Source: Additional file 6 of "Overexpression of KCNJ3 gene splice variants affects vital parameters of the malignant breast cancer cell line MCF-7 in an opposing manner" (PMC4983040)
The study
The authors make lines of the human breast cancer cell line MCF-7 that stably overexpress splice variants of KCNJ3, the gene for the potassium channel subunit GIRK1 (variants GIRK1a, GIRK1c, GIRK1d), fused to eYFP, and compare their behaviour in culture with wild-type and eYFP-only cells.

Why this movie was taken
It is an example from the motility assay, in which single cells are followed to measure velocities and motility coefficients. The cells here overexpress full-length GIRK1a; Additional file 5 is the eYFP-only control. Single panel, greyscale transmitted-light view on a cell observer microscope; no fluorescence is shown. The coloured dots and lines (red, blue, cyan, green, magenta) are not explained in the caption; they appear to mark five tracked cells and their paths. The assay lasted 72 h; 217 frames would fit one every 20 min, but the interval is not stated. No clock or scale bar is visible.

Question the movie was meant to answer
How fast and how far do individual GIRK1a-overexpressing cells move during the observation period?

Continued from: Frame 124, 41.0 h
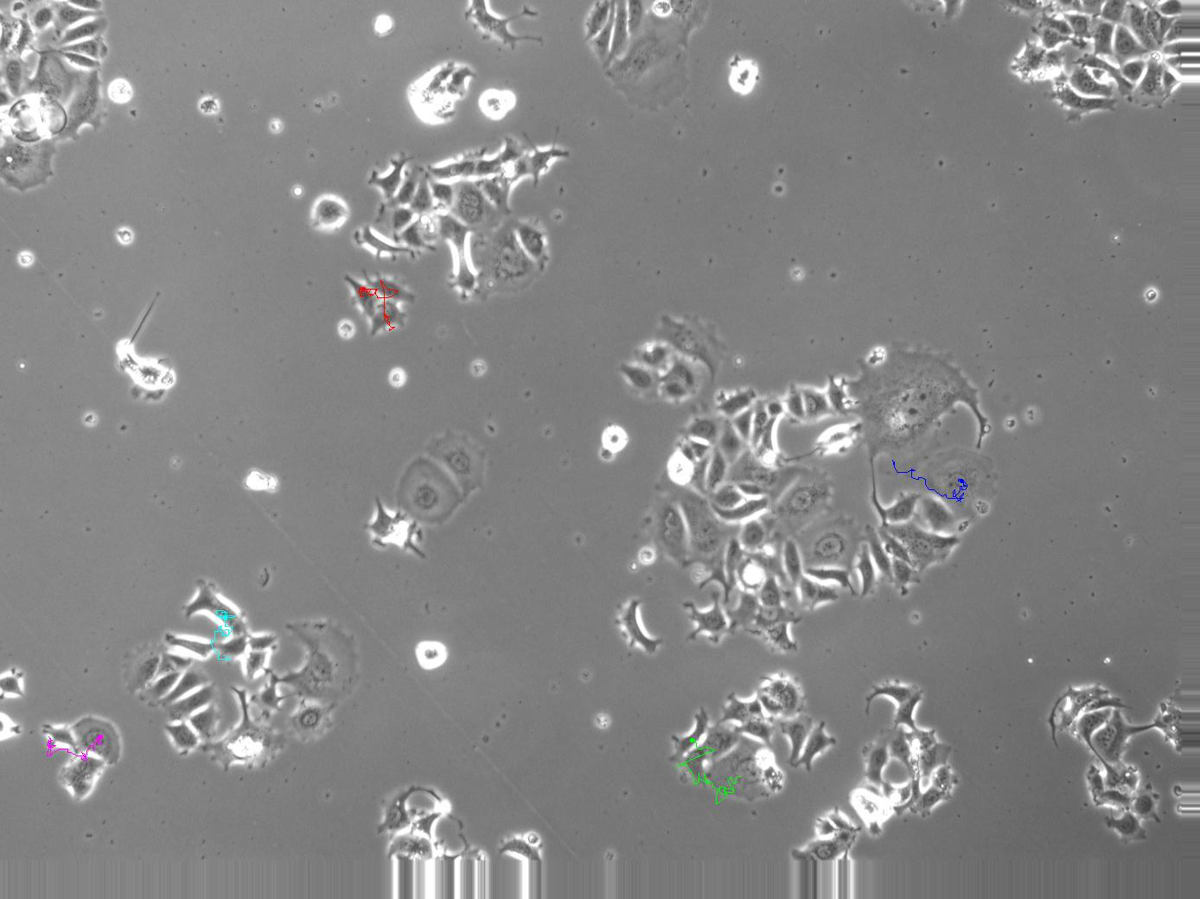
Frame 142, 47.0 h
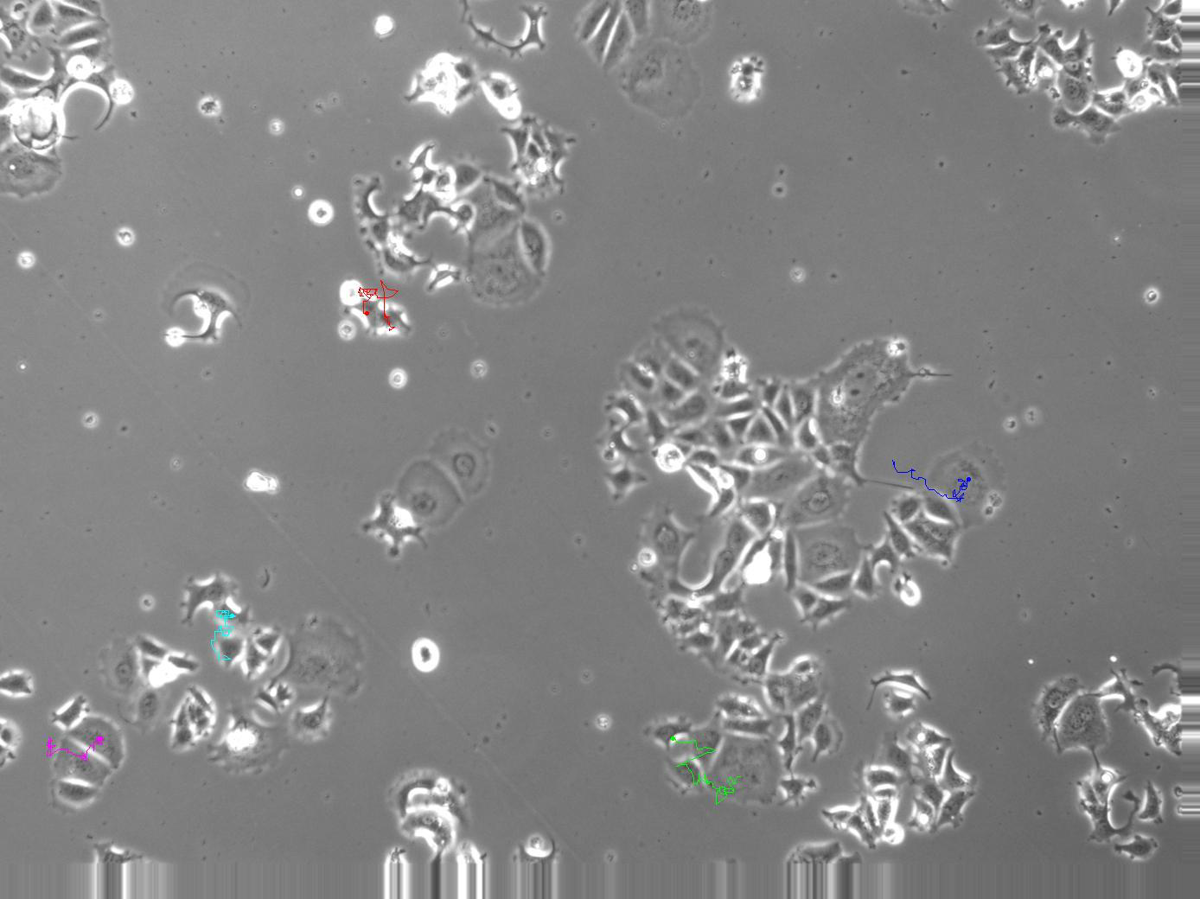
The largest island is growing by joining its neighbours, although contraction still opens gaps inside it. The small group above merges into it by about 43 to 44 h, and cells along its lower margin crawl outward until they bridge to the next island by 47 h. Protruding margins probably form new E-cadherin contacts where they meet. A concave gap nevertheless widens on the opposite side from the tracked cell.

The big flat cell switches direction again. It re-spreads toward the tracked cell by 43 to 44 h, then retracts sharply from 45 h, and its body ends against the sheet with a thin tether still reaching the tracked cell's group. This looks like alternating protrusion and contraction rather than stable polarity, so the strong polarity I inferred at 41 h was short-lived.

The lone cell loses its long extension by 42 h, cycles through crescent and bipolar shapes, and then spreads a thin fan, shifting by more than its own width. The five tracked cells move far less, and the group around the uppermost one compacts and partly rounds.

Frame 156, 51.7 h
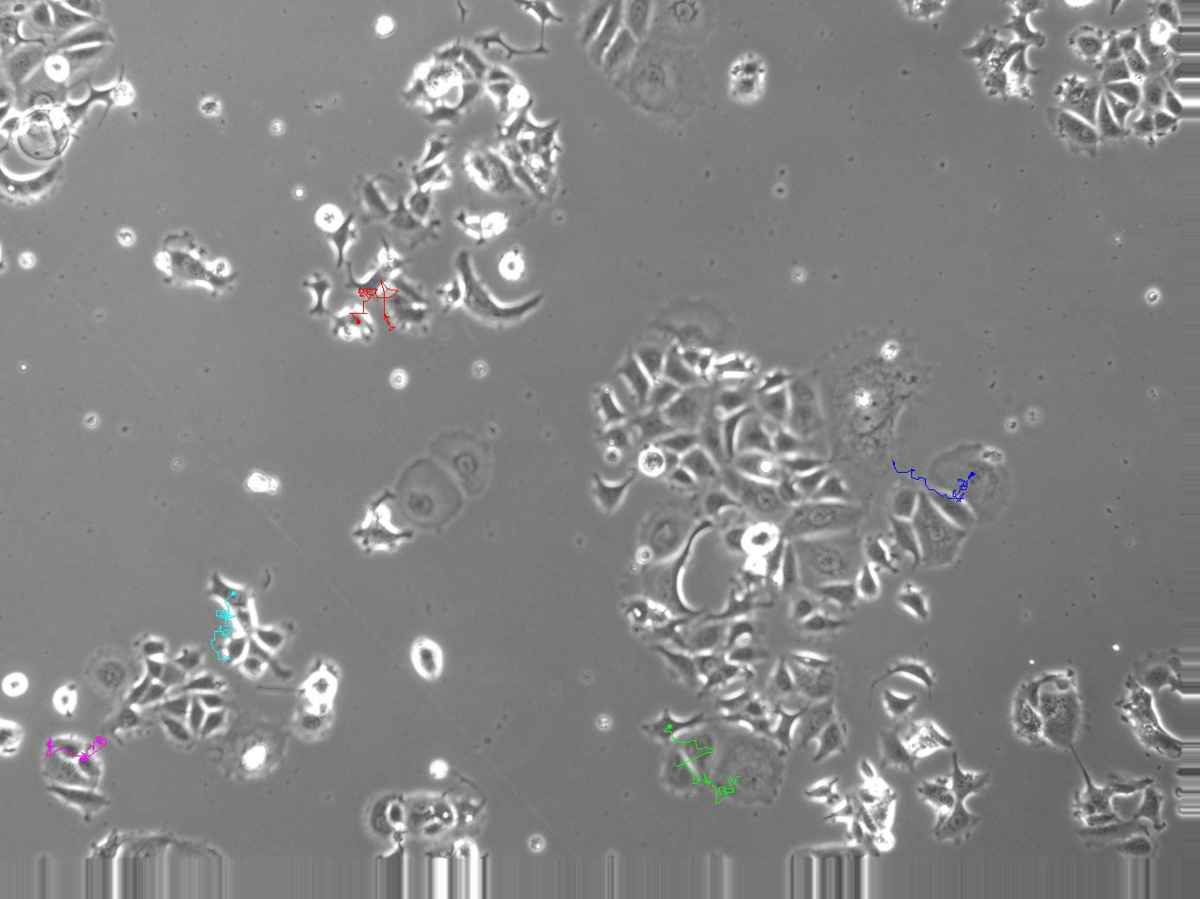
Whole-cell contraction dominates this interval, and it can happen quickly. In the island near the uppermost tracked cell, the broad flat cells let go of most of their spread area between 47.7 and 48.7 h, collapsing into a crescent with bright horns that breaks from the sheet. The arc between its ends suggests actomyosin shortening against a few surviving adhesions. One horn becomes a separate round cell by 51 h. A broad flat cell in the lower island also compacts, mainly after 51 h.

Contraction remains reversible. The lone cell spreads by 48.7 h, contracts to a bar at 50 h, then becomes irregular by 51.7 h. The largest island closes its inner gap by 48.7 h but reopens it by 51.7 h, while its big flat cell thins and spreads back toward the tracked cell. The isolated flat pair hardly changes, so this contractility varies between cells.

All five tracked cells still gain little distance. Without the control, neither the contractility nor the slow travel can be assigned to GIRK1a.

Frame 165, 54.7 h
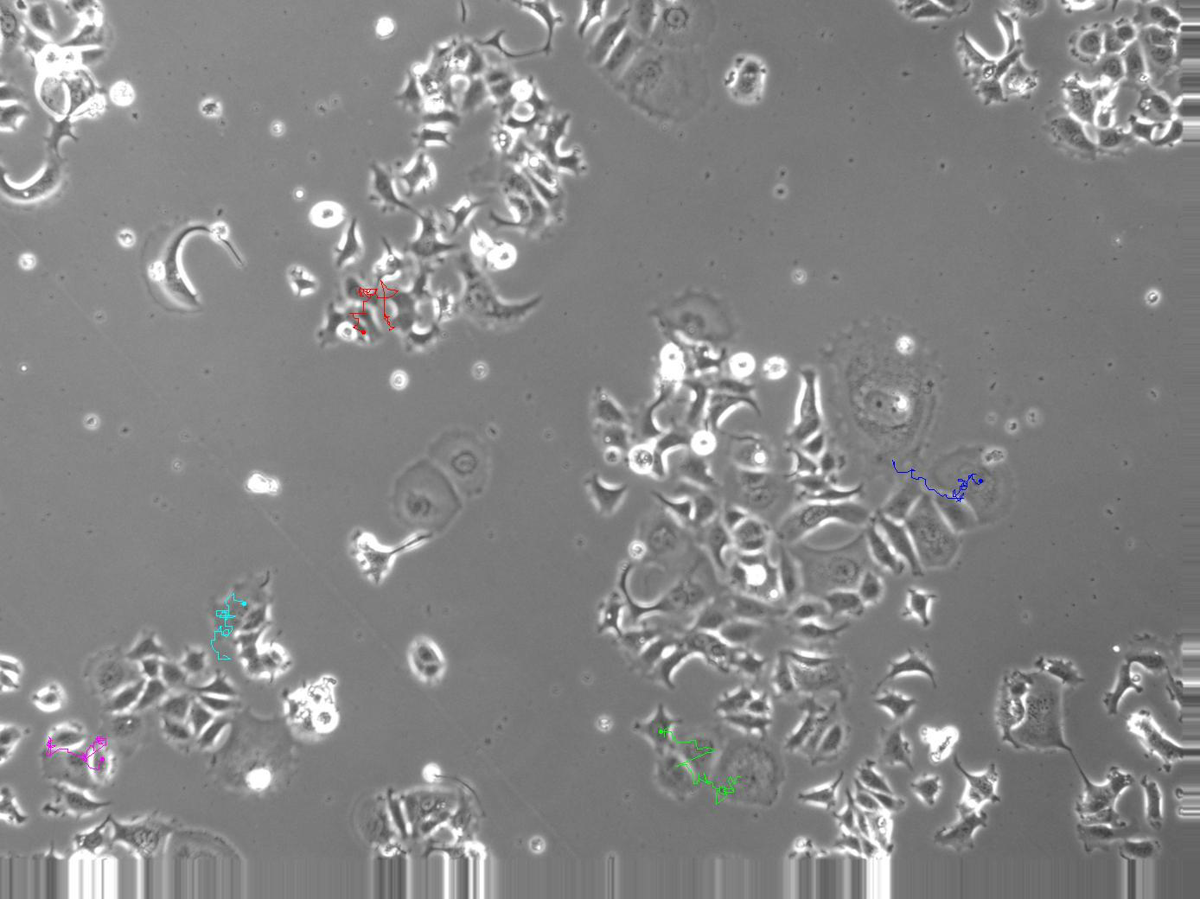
Adhesion in the largest island is failing along its upper margin, while elsewhere contraction and respreading keep alternating. Between about 53.7 and 54.7 h, several elongated marginal cells become round and bright, and sheet cells below them narrow into spiky shapes. Clustered rounding suggests a local loss of anchorage under actomyosin tension; mitosis remains possible for individual cells but needs later daughters.

The big flat cell separates from the sheet by 52.7 h, leaving a concave gap, then spreads into a rounded disc by 54.7 h without rejoining it there. The inner gap closes by 52.7 h and reopens from 53.3 h. The lone cell flattens by 52.7 h, then draws into a crescent with a long, thin process, repeating its earlier cycle. The spiky cell beside the still quiet flat pair also elongates, mainly after 53.7 h.

The isolated round body, never joined by another cell, flattens, and a border across it is visible from 53 h. It therefore now holds at least two cells, the clearest evidence so far that cells divide here.

All five tracked cells gain little distance, so rapid shape change still does not become sustained migration.

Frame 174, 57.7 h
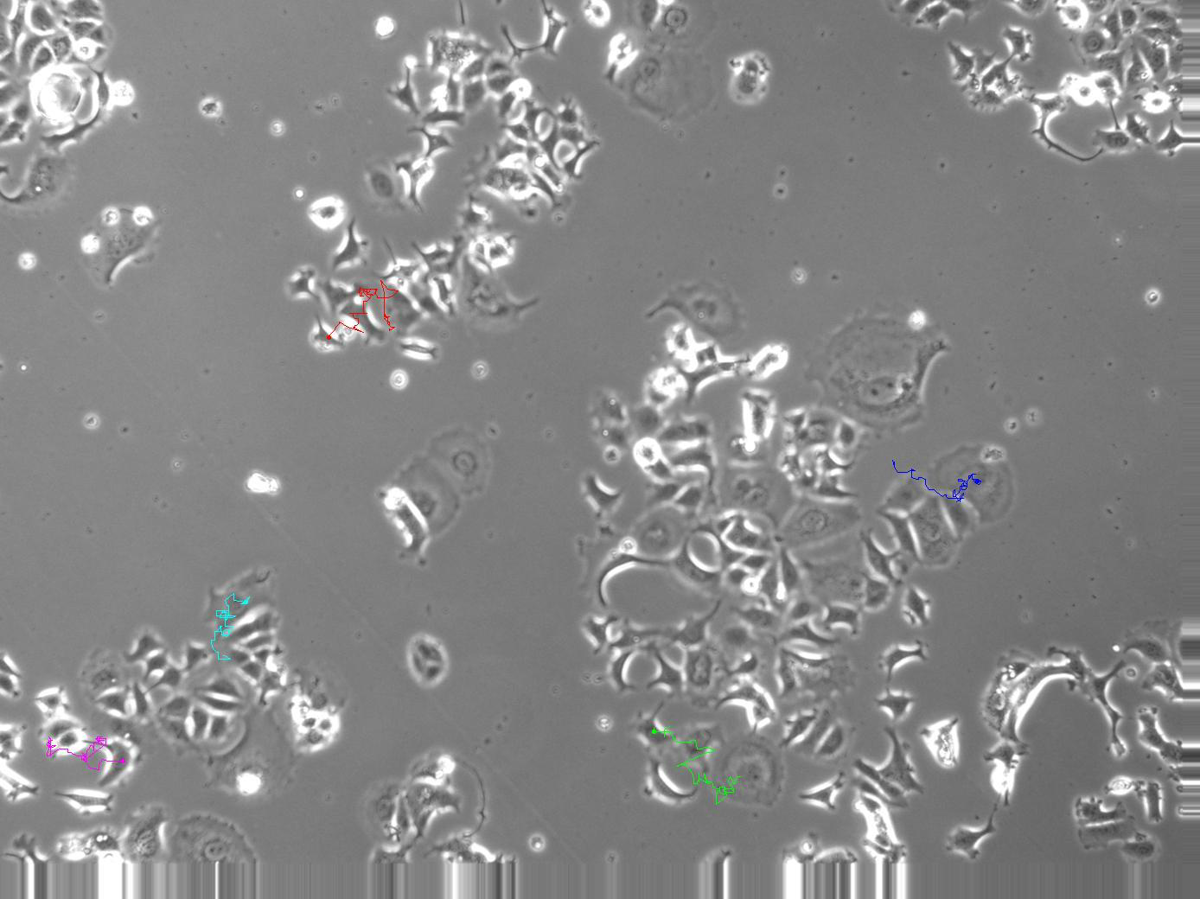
Abrupt contraction remains the dominant behaviour, but cells with surviving adhesions respread. Between the islands, a broad cell tethered by a long process to a lower neighbour stays spread until about 57.3 h, then gives up most of its area by 57.7 h, leaving a taut bright arch. The neighbour brightens and shortens at 57.3 h, and the tether is gone by 57.7 h. Failure of that link probably let actomyosin shorten the cell onto its remaining anchor points. In the largest island, one inner gap closes by 55.3 h and reopens by 56.7 h, while another fills with a flat cell, so opening and sealing proceed side by side.

The big flat cell pulls in its lower edge by 56 h, leaving horn-like attachments, then respreads. The lone cell compacts by 55.3 h and flattens again by 56.7 h. The spiky cell draws its body against the still flat pair, suggesting that contraction can move a cell toward its anchor. Some rounded upper-margin cells elongate again, favouring reversible loss of adhesion there.

The uppermost tracked cell moves roughly one cell width outward and the lowest-left one rather less; the other three barely move.

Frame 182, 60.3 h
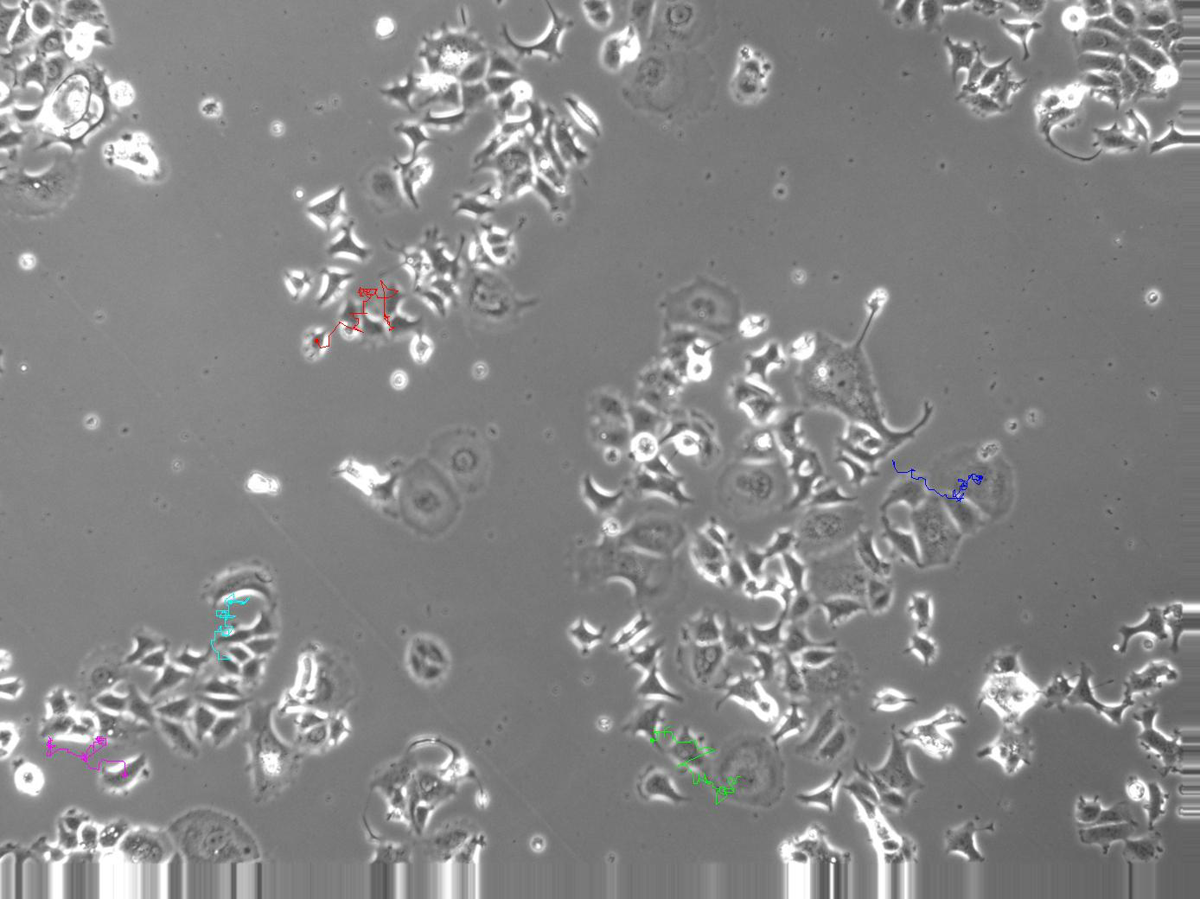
Collapse of broad cells continues, now showing what happens when anchors give way. The big flat cell retracts its outer margin from about 58.7 h and settles against the sheet, leaving two long arms: one to a small round body, the other curving toward the tracked cell's group. This pattern suggests actomyosin shortening around persistent integrin adhesions. The taut arch between the islands recoils into a compact, spiky body by 58.7 h, probably after losing an anchor. The broad cell in the lower-left island also narrows, mainly by 60 h.

Spreading opposes this: a thin flat cell covers the largest island's left-hand gap by 60 h, while another hole opens below the big cell at about 59 h.

The lone cell alternates between flat, crescent and compact within an hour, yet ends more than its own width away, so contractile cycling can yield travel when neighbours are absent. The spiky cell swings outward but stays against the quiet pair. The uppermost tracked cell's group loosens; all five tracked cells move little.

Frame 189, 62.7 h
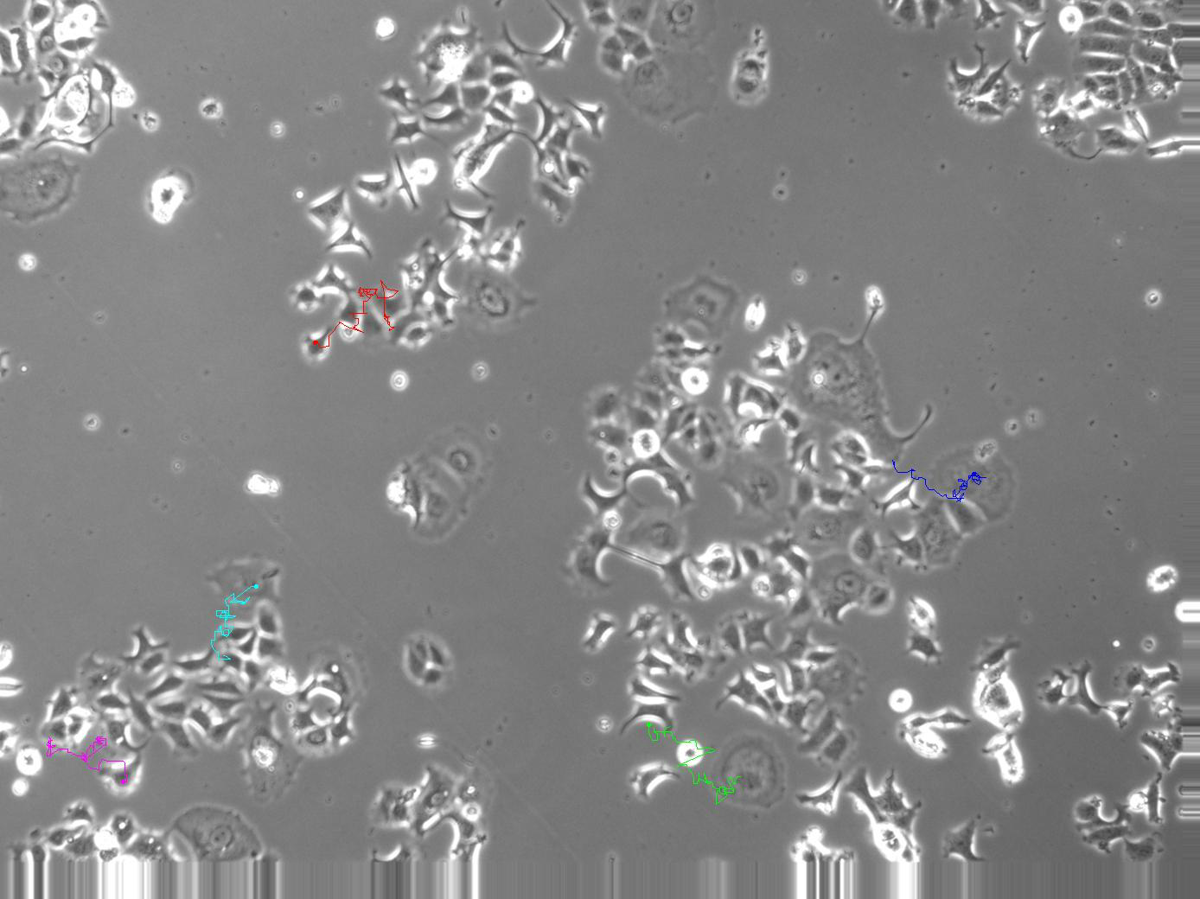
Contraction and respreading continue to cycle, and contact with a contracting neighbour now reshapes the long-quiet flat pair. The spiky cell swings its outer end in by 60.7 h and settles against or over the nearer flat cell by 61 h, which then looks narrower and more irregular. Direct pulling or overlap could explain this. The lone cell alternates between flat and crescent shapes, rounds by 62.7 h, and ends roughly its own width away, again gaining travel without neighbours.

In the largest island, the thin cell that covered the left-hand gap retracts into a bright crescent around 61 h, leaving a taut strand by about 62 h, as if actomyosin is pulling between surviving anchors. The big flat cell keeps both long arms, so those adhesions turn over slowly. A cell beside the lowermost track rounds between 61.3 and 62 h; mitosis or detachment would fit.

The arched cell above the lower-left island flattens by 61.3 h. The tracked cell there shifts slightly outward; the other four barely move.

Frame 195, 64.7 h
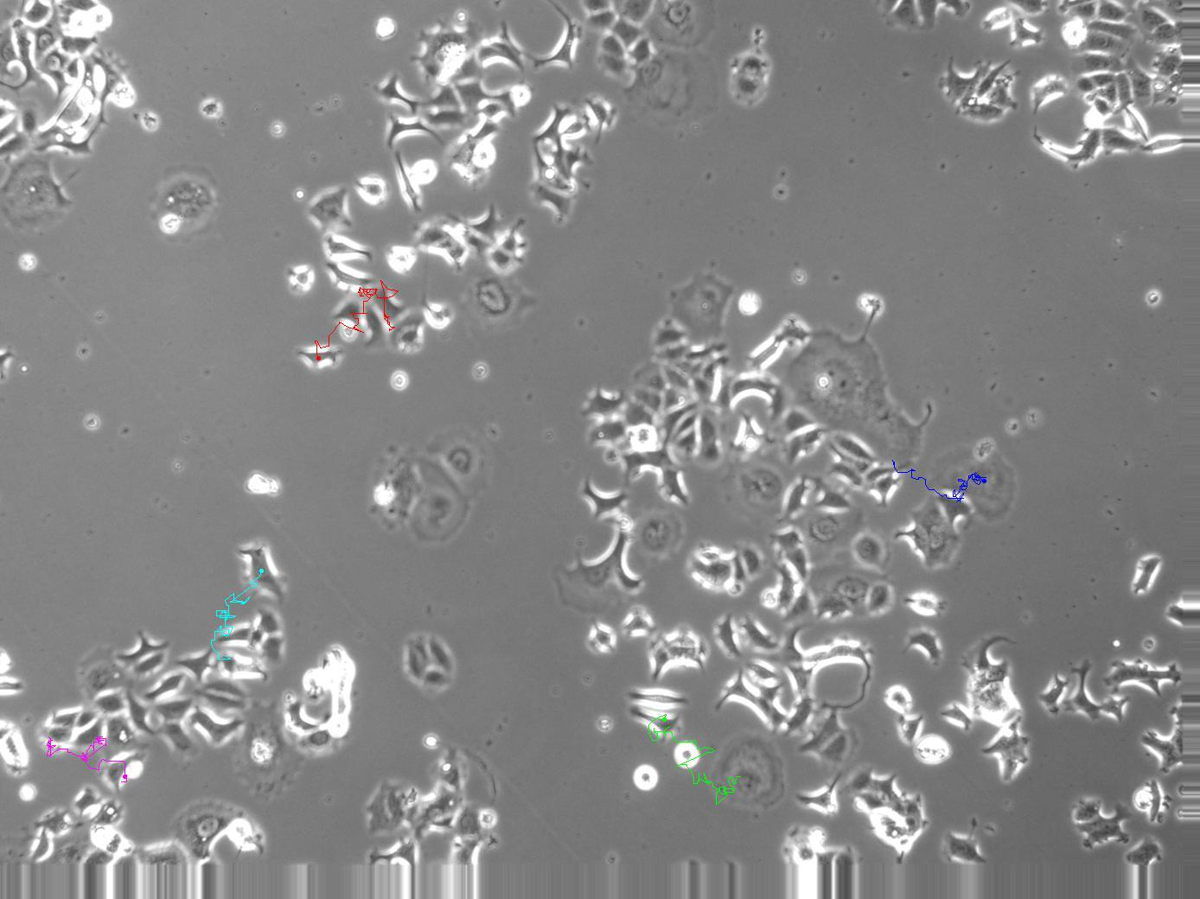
Contraction is tearing open new spaces while neighbouring cells respread. The broad cell at the tip of the lower-left island, where one track ends, stays flat until 64 h, arches by 64.3 h and is a narrow, spiky body by 64.7 h; its track end barely shifts. Fast loss of area with little travel again suggests actomyosin shortening around retained adhesions. Gaps with taut, concave edges also open around 64 h low in the largest island and in the cobblestone sheet at the upper right.

Spreading is equally quick elsewhere. The strand across the left-hand gap disappears by about 64 h as its outer cell spreads onto free substrate, then re-forms a concave inner edge. The big flat cell widens along its lower arm, probably using that adhesion as a foothold.

The spiky cell partly flattens, and the flat cell it covered regains its rounded outline, so that deformation was reversible. The round cell beside the lowermost track has not divided, making ordinary mitosis less likely; a neighbour rounds by 63.7 h. All five tracked cells move little.

